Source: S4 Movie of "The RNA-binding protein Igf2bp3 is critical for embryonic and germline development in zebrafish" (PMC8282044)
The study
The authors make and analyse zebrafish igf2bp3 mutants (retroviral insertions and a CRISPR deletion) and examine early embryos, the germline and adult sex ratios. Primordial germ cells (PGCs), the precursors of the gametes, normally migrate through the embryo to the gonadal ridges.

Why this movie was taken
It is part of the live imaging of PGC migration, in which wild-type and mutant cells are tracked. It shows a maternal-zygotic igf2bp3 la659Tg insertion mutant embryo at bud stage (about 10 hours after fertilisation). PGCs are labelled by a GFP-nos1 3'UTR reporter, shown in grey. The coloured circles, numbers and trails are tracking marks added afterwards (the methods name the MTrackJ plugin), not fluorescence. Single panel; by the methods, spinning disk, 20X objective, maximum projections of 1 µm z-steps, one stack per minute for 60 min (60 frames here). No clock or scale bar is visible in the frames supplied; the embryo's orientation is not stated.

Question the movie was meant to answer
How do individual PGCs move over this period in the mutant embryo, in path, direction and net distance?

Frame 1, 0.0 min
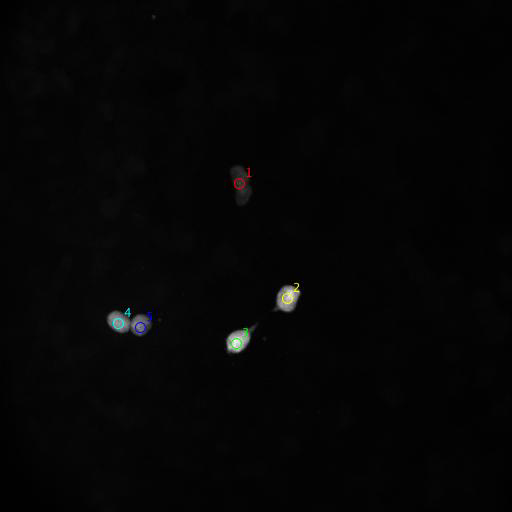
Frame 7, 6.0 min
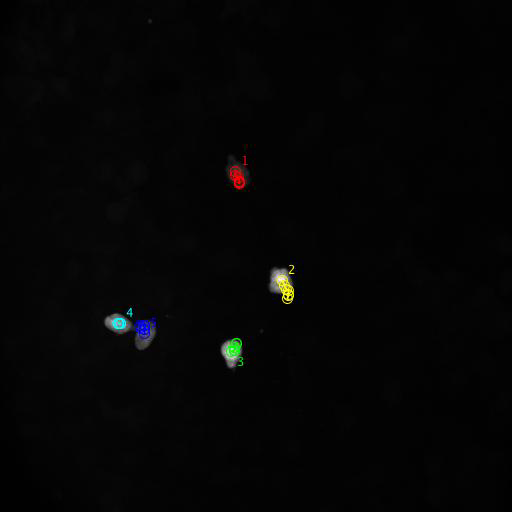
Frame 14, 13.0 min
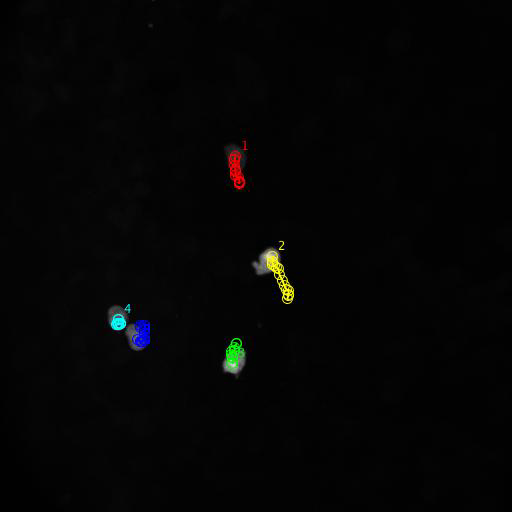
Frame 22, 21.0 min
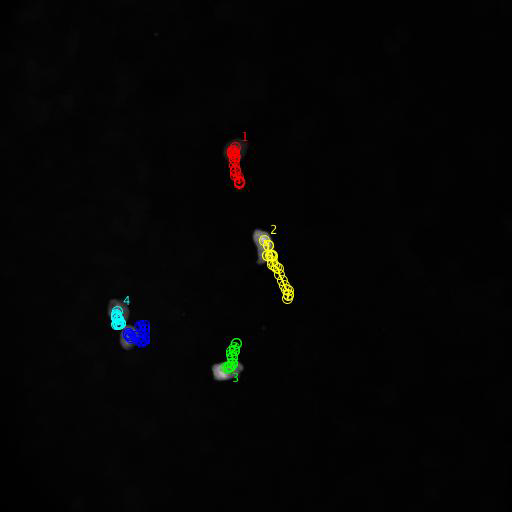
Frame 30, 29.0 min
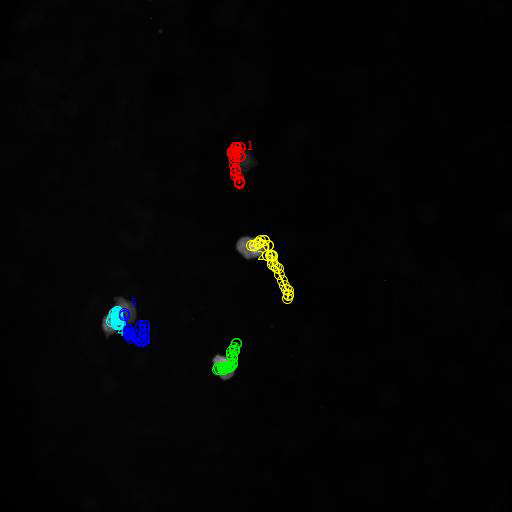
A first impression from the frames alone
The tissue seems to converge while cells 5 and 3 end up displaced against or across it. Seen: two persistent specks shift smoothly, and their levels along the axis from cell 3 to cell 1 approach each other by more than a cell diameter over the hour. This agrees with the somatic drift toward the middle of the group described in the notes. The net displacement of cell 5 and the late run of cell 3 go largely the other way from the nearer tissue. Known: convergent extension moves tissue at this stage, so a raw PGC track is the sum of crawling and carriage. Inference: net distances in this embryo may understate active crawling in some cells, and the apparent defect may be a failure to follow convergence rather than weak motility. The specks could lie in another layer.

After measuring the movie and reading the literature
Some stray germ cells end up against tissue flow
In one mutant fish embryo the faint surrounding tissue streams steadily across part of the field, and 3 of 5 out-of-place germ cells end the hour displaced against the tissue motion measured around them, although the projected images cannot show whether cells and tissue are at the same depth.

Untested first: the movie is a projection, so nothing here shows that the moving tissue and the germ cells share a depth, and one embryo with five cells cannot tie the behaviour to the gene.

A germ cell in a gastrulating fish moves because it crawls and because its surroundings move. Do the stray germ cells in this igf2bp3 mutant go with the tissue?

The first reader's two specks shift smoothly but are weak evidence: their approach is 27-40 px depending on method, about one cell diameter. The dim somatic background is better. Block matching shows a smooth stream running down and right on the left of the field and dying away by mid-frame. The method recovers a synthetic shift and reverses with time. Kymographs show somatic streaks slanting past cells 4 and 5, and a third speck starting beside cell 5 runs 56 px to the right.

Three of five germ cells end with a net component against local tissue, clearly so for cells 5 and 3, with slips of about 93 and 61 px. Cell 2 goes mainly across. Cell 1 is within error. Cell 4 goes with the tissue, at about a third of its distance. Only cells 4 and 5 lie in strong flow, and they disagree in direction.

In other embryos most tracked cells go with the tissue: 6 of 7 in wild-type S2 and 6 of 6 in mutant S3. Tissue accounts for about 77% of mean midline-ward displacement over all seven S2 cells (70% without the counter-flow cell) and 67% in S3. These shares may be too low, because some S2 blocks reached the search limit, and some S2 starts are extrapolated at the frame edge. Against the reading, one wild-type cell goes against the flow, another lags, and slip sizes there are as large in unmatched pixels. In S8 one germ cell matches its tissue and another near the midline seems not to; identities are uncertain.

Figure 5 already shows reduced displacement and straightness at normal speed in ectopic cells, and the authors blame guidance. Correcting germ-cell movies for gastrulation movement is established (PMC10110502). What remains new is small: a counter-flow displacement, in one mutant embryo, that raw net distances conceal.

Seen: the flow, and two cells clearly displaced against it in projection. Inferred: shared depth, active crawling, dorsal convergence as the stream. Untested: loss of igf2bp3 as the cause. The decisive test is labelled somatic nuclei in the z-stack, subtracted at germ-cell depth, in both genotypes.

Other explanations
1. Different layer (0.35). The PGCs sit in or against a non-converging layer while the visible flow is in another. For: maximum projection; the right half is nearly stationary with larger blobs. Against: in S2 and S3 PGCs mostly travel with visible tissue; near 4/5 the zero-shift correlation is 0.13-0.32, against peaks of about 0.65-0.77 (early), so no competing static texture is seen there. Not excluded.
2. Adhesion or arrest of the 4/5 pair rather than crawling (0.1). For: they stay in contact, and cell 4 moves little. Against: cell 5 advances up-left behind a protrusion.
3. Whole-embryo drift, rolling or registration (0.03). Against: strongly non-uniform flow, no repeated frames.
4. Compression or bleaching artefact (0.05). Background falls by half; static blocks bias flow toward zero, most for cells 1-3. Shift and reversal tests pass.
5. Ordinary variation among PGCs (may coexist with the best explanation). 1 of 7 wild-type cells also goes against the flow; with 3 of 5 from one embryo, a genotype difference is untested.

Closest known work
NEAREST: PMC10110502 (opened in passages). Same: movies registered "to correct for gastrulation tissue movement"; PGC movement followed relative to somatic nuclei; cxcr4b-/- PGCs migrate non-directionally. Left as new: only the measured counter-flow displacement of ectopic igf2bp3-mutant PGCs at bud stage, in one embryo.
- PMC8282044 (source; passages and Fig 5 opened). Same: low net displacement at normal speed. Differs: no tissue reference in what was read.
- PMC8260996 (review; passages opened). Same: polar PGCs "move forward relative to neighboring cells". Differs: the passage returned does not treat carriage by convergence.
- PMC4397908 (passages opened). Filopodia and Cxcl12a guidance; no flow subtraction in the passages returned.
- PMC7250581 (not opened; abstract opening only). Convergence and extension of gastrula tissue; no PGCs in the opening.

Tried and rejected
- Specks alone as proof of convergence: borderline (27-40 px), unknown depth; replaced by a background flow field.
- Symmetric convergence on the middle of the group: not what the field shows.
- "All ectopic cells slip backward": rejected, since cell 4 goes with the tissue and cell 1 is within error.
- Mutant specificity: rejected, since 1 of 7 wild-type cells also goes against the flow and wild-type slip sizes are as large in unmatched pixels.
- Automatic ring tracking lost cells 1 and 4 late; end points came from fluorescence and zoomed views.
- S8 as a counted control: identities uncertain; the leftmost PGC matches its tissue, another near the midline does not.
- Micrometres: scale and cropping uncertain. S1: background too dark.
- Not run: S2/S3 flow with a wider search range; any depth test.

